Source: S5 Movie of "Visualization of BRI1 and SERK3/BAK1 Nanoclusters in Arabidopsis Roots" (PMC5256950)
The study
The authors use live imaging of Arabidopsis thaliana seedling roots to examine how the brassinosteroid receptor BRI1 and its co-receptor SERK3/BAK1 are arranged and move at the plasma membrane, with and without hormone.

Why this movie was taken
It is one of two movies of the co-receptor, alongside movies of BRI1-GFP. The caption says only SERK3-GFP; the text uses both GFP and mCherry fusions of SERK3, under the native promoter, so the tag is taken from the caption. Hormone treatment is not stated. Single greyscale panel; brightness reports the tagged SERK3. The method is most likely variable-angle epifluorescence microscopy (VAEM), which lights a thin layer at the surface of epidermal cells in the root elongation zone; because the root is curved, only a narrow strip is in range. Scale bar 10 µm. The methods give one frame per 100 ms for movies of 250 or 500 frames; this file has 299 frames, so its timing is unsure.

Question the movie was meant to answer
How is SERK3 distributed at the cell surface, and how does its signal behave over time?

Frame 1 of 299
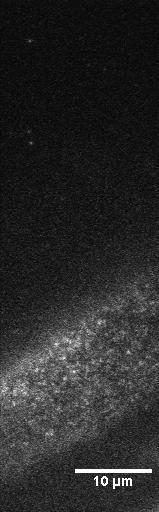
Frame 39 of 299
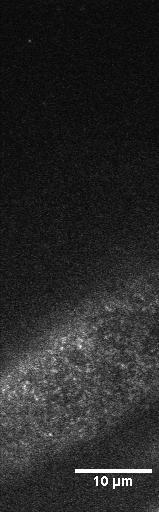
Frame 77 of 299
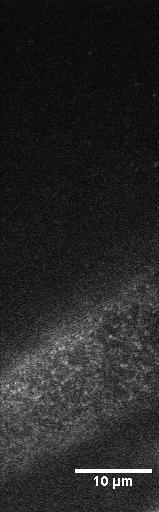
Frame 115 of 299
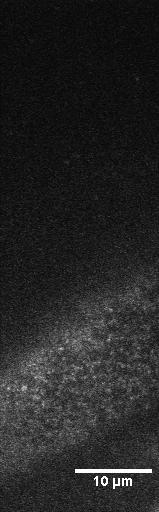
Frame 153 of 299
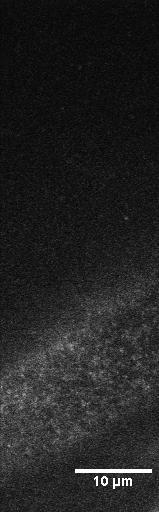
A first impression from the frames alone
SERK3 sites go dark and then light up again at the same places many seconds later. In the close-ups, one mid-face punctum is strong at frames 1, 9 and 18 and is lost soon after frame 20, as Note 1 records. A spot is seen again at nearly the same place, by eye within about 0.2 µm, at frames 103 and 111 and again at about 162-171. A neighbouring site shows signal at about frames 39-52, 162-179, 196-205 and 256. The notes treat the first loss as the end of that cluster and do not describe its return. Re-use after gaps of several seconds (at 100 ms per frame) would mean that the place outlasts the SERK3 assembly. A fixed wall or cortex attachment, a membrane domain or a recurrent trafficking site could do this. A stable cluster hovering near the detection limit, chance re-lighting in a crowded field, or fixed camera pixel gain could look the same. The repeats come from sampled frames judged by eye.

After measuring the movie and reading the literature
One receptor spot dims, then brightens in place
One of two examined spots of the plant receptor partner SERK3 faded to about background and stepped back up at nearly the same point; blinking of a few fluorescent tags in a lasting cluster is the likeliest cause, but this was not tested.

The deciding tests, a single-GFP blinking calibration, a fixed-seedling control and a laser-power series, cannot be run on these files, so the cause is untested. What can be said is narrower than the first reader's note: 1 of the 2 sites dims to about background and returns.

Site A loses most of its light at frames 20-22, keeps an intermediate level to frame 72, and is near background for frames 73-95. It steps up at frame 96 and holds about half its first brightness to frame 112; its centre is then about 36 nm from the first. A weak peak beside it persists in the gap, and an automatic return counter that found 70% of injected blinks scored A as zero, so "dark" is itself qualified. Site B only dims and flickers; a spot remains in its supposed gaps.

The single-frame step favours tags switching over slow arrival of receptors. One other spot in the face jumps repeatedly between nothing and full light, and at least 2 of 3 analysed dots outside the lit face go to zero and come back at one place. Such switching needs no receptor site, although those dots are unidentified. Against simple blinking, the light lost at frame 20 exceeds what returns, a later rise near frame 150 is gradual, and 23 frames is a long gap. A neighbour about 0.6 µm away fades just before A rises, so movement or chance stays open.

The population does not settle it. Former bright sites relight in 13 of 152 overlapping dark windows, 8.6% against 4.3% at shifted places. The first-dark-run test gives 11 of 42 against 21.6%, which is not significant. Three of five other movies show the windowed excess, but one of those is the ER marker, and the only other SERK3-GFP movie shows 0 of 290. The excess is therefore not specific to SERK3.

The source paper reports about two receptors per SERK3-GFP cluster and discrete losses; its S3 Fig, the closest figure, was not offered. Nearest paper opened: PMC7536177, where single fluorescent proteins reappear in place after seconds.

I hold blinking of a few tags in a persistent cluster at about 55%, for site A only, and a refilled durable site at about 8-10%. What is left as new is one ordinary-looking trace. Its use is a caution: a lost spot in such movies need not be endocytosis.

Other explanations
1. Durable site refilled by new SERK3 (about 10%). For: 13 of 152 dark windows at former bright sites relight, 8.6% vs 4.3% shifted; early-late correlation through a dark middle r=0.065, p=0.02. Against: same excess in the ER marker, none in S6; first-dark-run returns 11 of 42 vs 21.6% at 6-px shifts, p=0.29.
2. Chance or a neighbour moving in (about 20%). For: A was chosen by eye; a check is not significant; a spot at (62,382), about 0.6 µm away, is bright at frames 61-77 (22-29), fades by 85-93, and A rises next. That spot may also depress A's local contrast during the gap. Against: the 36 nm match and single-frame step.
3. A stable cluster near detection limit whose weak member never left (about 10%). For: weak peak of 10-11 at (66,379) in the gap. Against: 3x3 signal of 2.1 for 23 frames. This is the best reading of site B.
4. Focus change or vesicle under the membrane (about 4%). For: gradual rise at 150-157. Against: neighbours do not change together by eye.
5. Camera gain or drift (about 1%). Against: A falls to about background; little drift.

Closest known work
PMC5256950 (opened; source): same clusters, few receptors, stepwise loss; no return described in what was read.
PMC7536177 (opened at passages), nearest for mechanism: single immobile PS-CFP2 and mEOS3.2 molecules reappear in place after gaps of seconds and mimic clusters; differs in fluorophore and synthetic platform.
PMC5383397 (opened at passages), nearest for biology: FLS2/BRI1-GFP clusters by VAEM appear or disappear suddenly, ascribed to exo/endocytosis; no same-place return in passages seen.
PMC6601011 (opened at passages): cell wall constrains FLS2, PIN3 and LTI6b; no same-place return in passages seen.
GFP on/off blinking over seconds is established knowledge; no open paper on it was found. What is left as new: at most one dim-and-return trace of SERK3-GFP in a root, with no shown new biology.

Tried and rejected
Drift and fixed camera gain. Site B as dark and relit. Return counter with 3x3 tolerance: found at least one return at 70% of 60 injected blinking spots vs 8% uninjected, but scored 0 for both A and B, because it needs a dark 3x3 neighbourhood; this counts against calling A fully dark. In the same call initial spots had 0.28 returns vs 0.10±0.03 shifted, but 0.20 at any place ever on, so most of that excess is selection. A count of clean stepwise returns over all 87 initial spots was not made. A check gave no output and is not used. The step finder merged frames 113-261, hiding the 153-171 rise. Earlier wording that A's levels are multiples of 24 and that off-face recurrence shows relighting is withdrawn.

